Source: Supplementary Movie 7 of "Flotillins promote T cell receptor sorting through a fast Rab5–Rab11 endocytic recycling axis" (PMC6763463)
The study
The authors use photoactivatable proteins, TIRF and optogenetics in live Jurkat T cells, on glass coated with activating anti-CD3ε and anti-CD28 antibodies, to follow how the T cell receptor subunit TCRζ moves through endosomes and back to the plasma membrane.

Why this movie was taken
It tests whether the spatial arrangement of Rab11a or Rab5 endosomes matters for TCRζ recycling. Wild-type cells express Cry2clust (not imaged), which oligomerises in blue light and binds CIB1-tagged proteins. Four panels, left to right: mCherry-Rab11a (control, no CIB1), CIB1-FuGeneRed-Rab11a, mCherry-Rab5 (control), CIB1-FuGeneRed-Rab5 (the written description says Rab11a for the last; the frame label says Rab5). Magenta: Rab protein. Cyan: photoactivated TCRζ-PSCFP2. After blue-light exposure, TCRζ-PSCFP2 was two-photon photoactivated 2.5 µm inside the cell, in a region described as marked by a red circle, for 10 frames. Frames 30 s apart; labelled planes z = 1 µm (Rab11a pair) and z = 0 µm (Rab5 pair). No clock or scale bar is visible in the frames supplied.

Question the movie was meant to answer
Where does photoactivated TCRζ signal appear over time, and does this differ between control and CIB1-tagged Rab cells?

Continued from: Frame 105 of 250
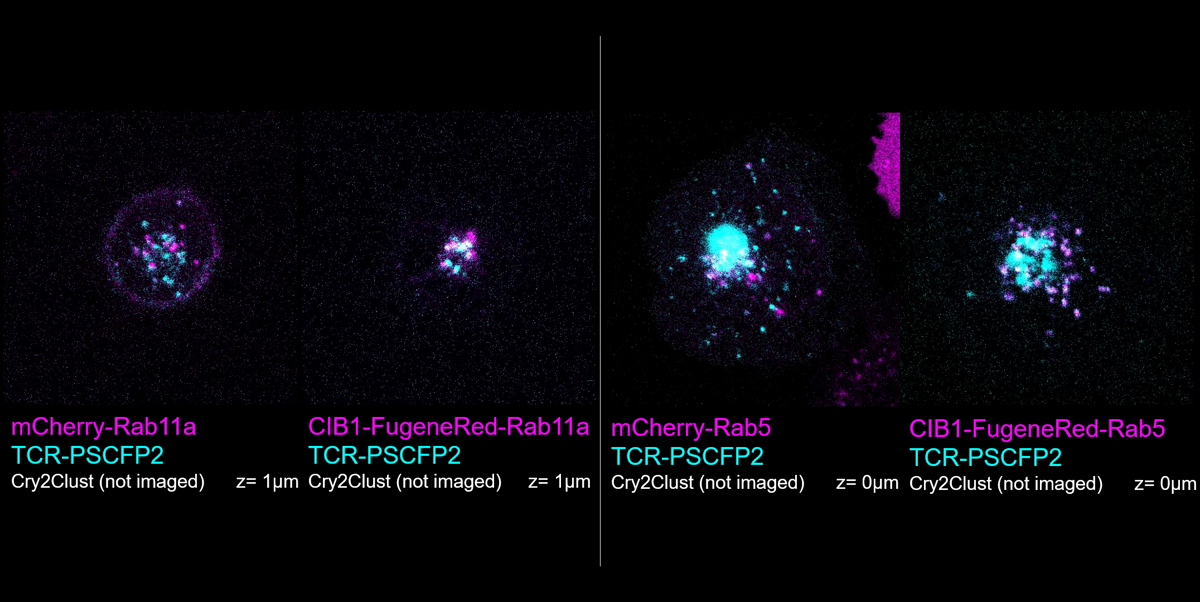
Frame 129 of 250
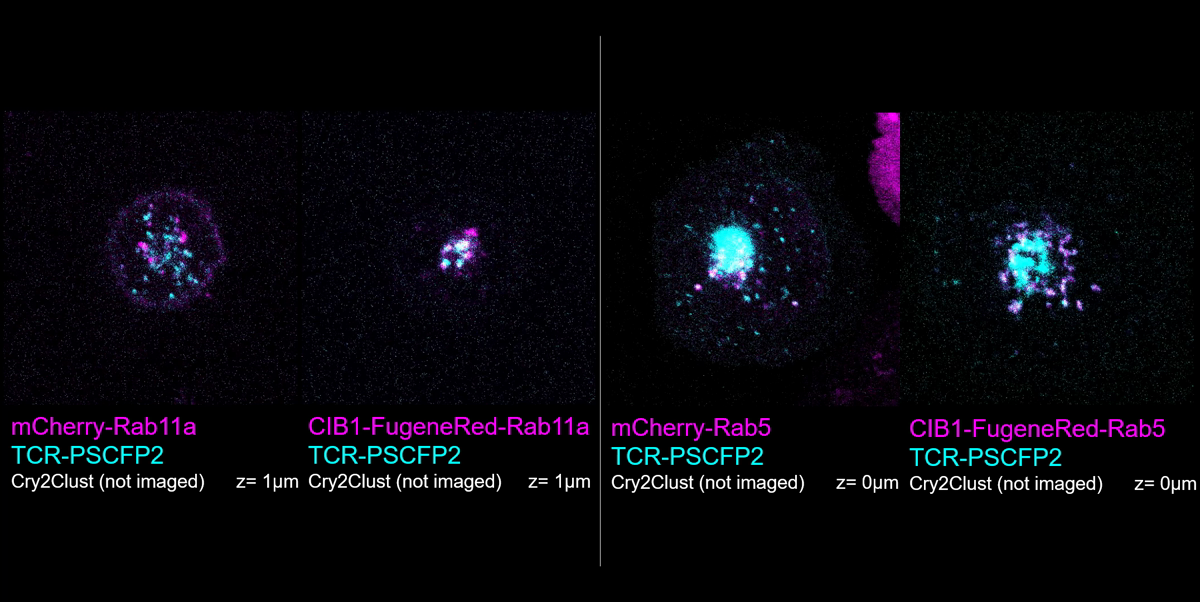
Control Rab5 endosomes go through another cycle of dispersal and regathering, while TCRζ mostly appears in separate structures. Midway, several large Rab5 endosomes lie well outside the pool with little or no TCRζ. By the end of these two minutes, by the stated interval, most have drawn back against one flank, leaving a double-positive endosome on either side. Position alone therefore does not predict cargo: some Rab5 endosomes probably move after sorting receptor away, or never received it. Many small TCRζ spots without detectable Rab5 still cross the central area. Diffuse TCRζ over the lamella is now roughly two-thirds above its starting level, which supports gradual delivery to the contact membrane, and the pool stays bright.

Control Rab11a cells spread TCRζ puncta farther toward the cell edge, about two-thirds of the outlying ones with some Rab11a, well above chance overlap, so part of this traffic probably uses Rab11a carriers. TCRζ along their outline stays about threefold raised. CIB1-Rab11a briefly stretches, then recompacts into a tight group of puncta, with TCRζ still confined. In CIB1-Rab5, the pool opens into a gapped network among coarser Rab5 clumps, while one or two outlying TCRζ spots change position and fade.

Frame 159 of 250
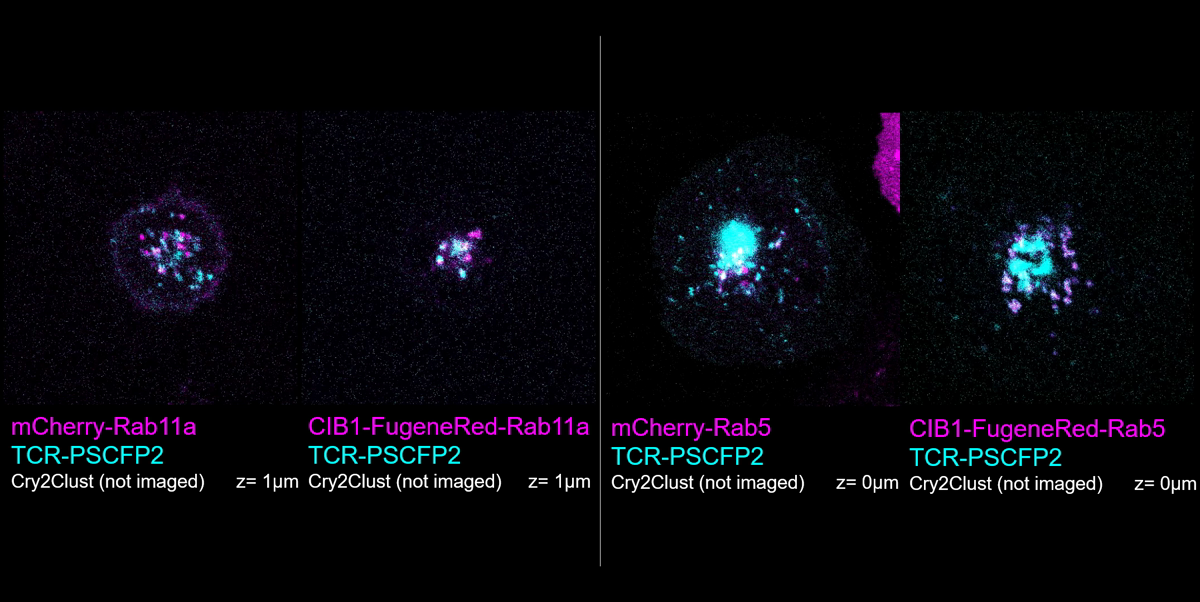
Control Rab5 endosomes disperse and regather again, but this time those at the pool and one beyond it end up carrying TCRζ. Early and midway, several Rab5 endosomes lie well outside the pool with little or no TCRζ, one elongated as if pulled along a track. A double-positive endosome then appears near the edge of the central area and is soon gone. By the end, an elongated double-positive structure lies beside the pool, and most Rab5 on the pool's flank overlaps TCRζ. This would fit empty endosomes returning to load cargo, although individual endosomes cannot be followed. TCRζ spots without detectable Rab5 fan out toward the lamella, some in short rows, and a faint TCRζ arc strengthens where the central area meets the lamella, as diffuse lamellar TCRζ also rises. Together these suggest receptor accumulating in surface membrane.

In the control Rab11a cell, TCRζ puncta again come close to the cell margin, and TCRζ along the outline has reached a plateau about three times its starting level, though insertion into the membrane is not seen. CIB1-Rab11a loosens into adjacent puncta; one TCRζ-rich punctum with only weak Rab11a moves outward and stays at the edge of the group, and a faint outlier appears briefly. In CIB1-Rab5 the gapped pool persists between flanking Rab5 puncta, with only faint, changing outliers.

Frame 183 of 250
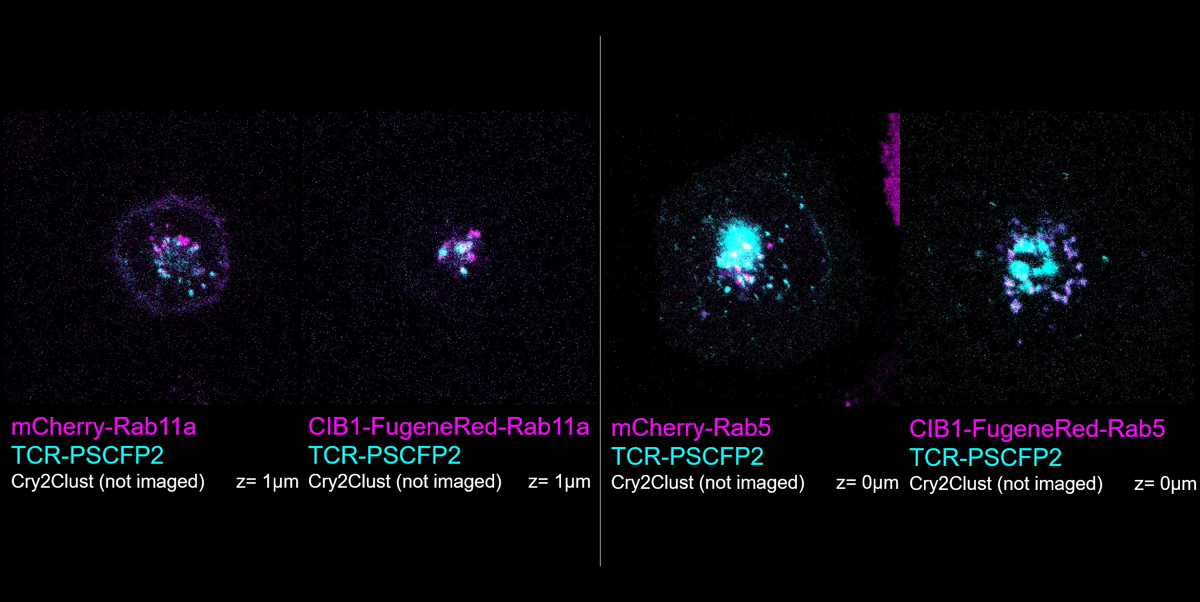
Control Rab5 cells probably now hold some TCRζ in surface membrane, not only in vesicles. The thin TCRζ arc on one side, where the central area meets the thin lamella, becomes continuous midway and is strongest at the end. It is too long and smooth for a row of carriers and fits plasma membrane seen edge-on as it curves off the glass. Rab5 already traced this boundary and has not brightened there, so a change in cell shape or focus alone is a less likely cause, though fusion is not seen. Diffuse TCRζ over the lamella holds at nearly twice its starting level. TCRζ spots without detectable Rab5 are widespread early, then thin out in the outer lamella, while the pool stays bright. Rab5-rich endosomes with little TCRζ reappear at the pool's flank, so the earlier overlap there was transient and does not establish cargo loading.

Control Rab11a cells draw most TCRζ puncta back from the margin, but TCRζ along the outline remains, so withdrawal of puncta does not mean delivery failed. CIB1-Rab11a still holds nearly all its TCRζ in the loosened group. CIB1-Rab5's pool remains gapped, with sparse, changing outliers, so weak outward traffic may continue.

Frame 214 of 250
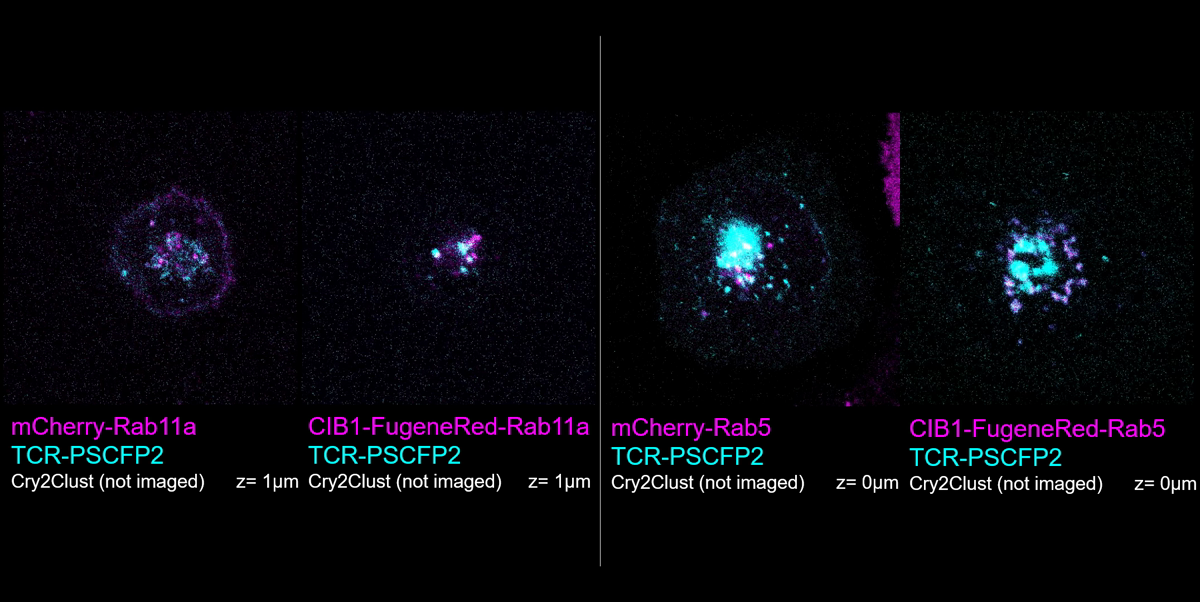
The CIB1-Rab11a cell now separates some TCRζ from its compact mass, so clustering appears to restrain receptor movement without fully trapping it. Small outlying TCRζ spots appear partway through, one with faint Rab11a nearby, and are nearly gone by the end. A brighter TCRζ punctum shifts outward on the same side and remains detached from the mass, with a smaller patch of Rab11a against it. This is probably part of the cluster coming loose, though a separate sorting carrier is possible; delivery by it is not seen. A faint TCRζ line is also emerging along this cell's outline, much weaker than in its control, so a little receptor may still reach the membrane.

In the control Rab11a cell, the larger Rab11a cluster breaks into smaller, scattered vesicles. A Rab11a vesicle and a TCRζ punctum briefly lie side by side near the margin, and later a lone TCRζ spot sits at the opposite edge while the rest stay central. Receptor therefore reaches the periphery in occasional carriers, about half of them with detectable Rab11a.

Both Rab5 cells are identical throughout because their recording ended with the previous image, about 15 minutes in; the TCRζ arc I noted had strengthened before that point.

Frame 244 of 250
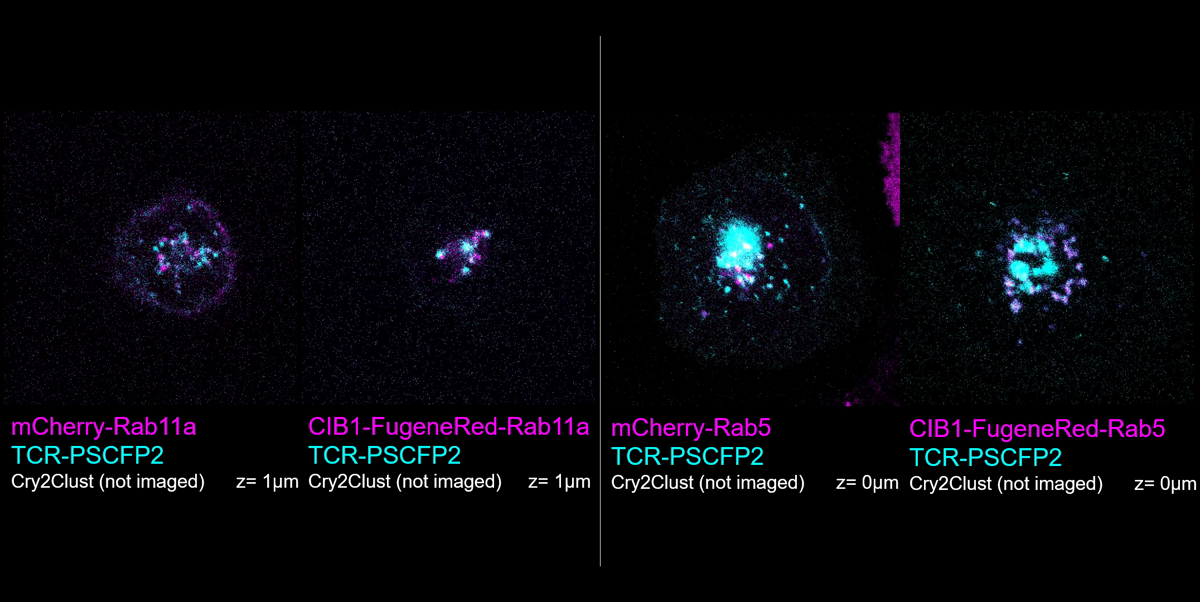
Control Rab11a cells send TCRζ puncta outward in brief excursions rather than a steady stream. The central TCRζ first resolves into brighter puncta, then several lie between the centre and margin on more than one side, some with Rab11a and some without. They soon gather centrally again, leaving one or two spots near the edge at changing positions. This fits two-way microtubule transport, with many carriers returning or leaving the plane. A thin TCRζ rim still follows the Rab11a-marked cell outline. It does not grow in these two and a half minutes, by the stated interval, but stands about three times above its level before photoactivation, while Rab11a there has not risen. It is therefore probably receptor in the plasma membrane, now roughly balanced between delivery and loss.

The CIB1-Rab11a cell keeps its separated TCRζ punctum beside the mass throughout, with Rab11a against it, which fits a loosened but still tethered part of the cluster; the cluster finally stretches into a chain of puncta. Its own TCRζ rim remains faint, and one more distant TCRζ spot appears briefly, so escape remains limited.

The recording of both Rab5 cells has ended, so they add no new evidence.

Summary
T cells hold internal TCRζ in a central store and return some of it outward. Each image is held for about six movie frames, so at 30 s per image the Rab11a pair runs about 20 minutes and the Rab5 pair about 15, ending at frame 183. TCRζ signal rose in all four cells until about frame 62 (5 minutes), matching ten rounds of photoactivation; earlier spread is mixed with new conversion.

In the control Rab5 cell, TCRζ spots multiplied beyond the pool from frames 14–26 (1–2 minutes). Diffuse TCRζ over the lamella then rose to nearly twice its starting level, and a thin arc strengthened up to frame 183 (15 minutes). In the control Rab11a cell, spots neared the margin from frames 32–44 (2.5–3.5 minutes), and TCRζ along the outline rose about threefold by frame 105 (8.5 minutes), then held, while Rab11a there did not rise.

CIB1-Rab11a formed a compact mass from frame 1 and kept most TCRζ within it, loosening from about frame 153 (12.5 minutes), with a faint late rim. CIB1-Rab5 stayed as separate puncta around its pool, with sparse outlying TCRζ. Most marked receptor stayed internal, although the control Rab11a centre dimmed after activation.

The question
The movie largely answers this. In controls, TCRζ appears first in the central pool, then as outlying spots, then as diffuse or rim signal that fits plasma membrane. With CIB1-Rab11a, the outline gained only about a sixth as much TCRζ as in its control, from a pool of similar brightness. With CIB1-Rab5, TCRζ beyond the pool hardly rose and no diffuse peripheral gain was clear, although Rab5-negative spots still appeared (frames 44–86). Endosome arrangement therefore seems to matter for both Rabs, in line with the traffic jam described for clustered Rab5 or Rab11 compartments (PMC10212091). Fusion is not shown, each condition has one main cell, cells differ in brightness and shape, the CIB1-Rab5 edge is not visible, and the pairs were imaged at different planes. CIB1-Rab5 did not collapse into one mass; the companion movie shows it clustering as fewer, larger puncta.

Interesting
1. Outlying TCRζ differs in Rab content. Most spots in the control Rab11a cell overlap Rab11a well above chance (about 50–85% against 10–25%). In the control Rab5 cell overlap falls from about 45% to 20%, but Rab5 also bleached heavily, so real sorting away from Rab5 is only moderately supported. Bleach-resistant Rab labels with Rab4, Rab8 or Rab35 co-imaging and a pH-sensitive surface-facing tag would test this.

2. A thin TCRζ process left the control Rab5 pool at frame 92 and was seen in that one image only. It may be a sorting tubule, but aligned vesicles are possible; confidence is low to moderate. Faster imaging with labelled microtubules, retromer or SNX markers, and brief nocodazole treatment would test it.

3. The CIB1-Rab5 cell's TCRζ pool became a gapped network flanked by Rab5 puncta (frames 129–183). It may be a Rab5-poor store, including Golgi holding newly made receptor, because photoactivation marks all TCRζ there. The arrangement is clear; its identity is a guess. Golgi and lysosome markers, plus cycloheximide or labelling receptor first at the surface, would separate recycled from newly made TCRζ.

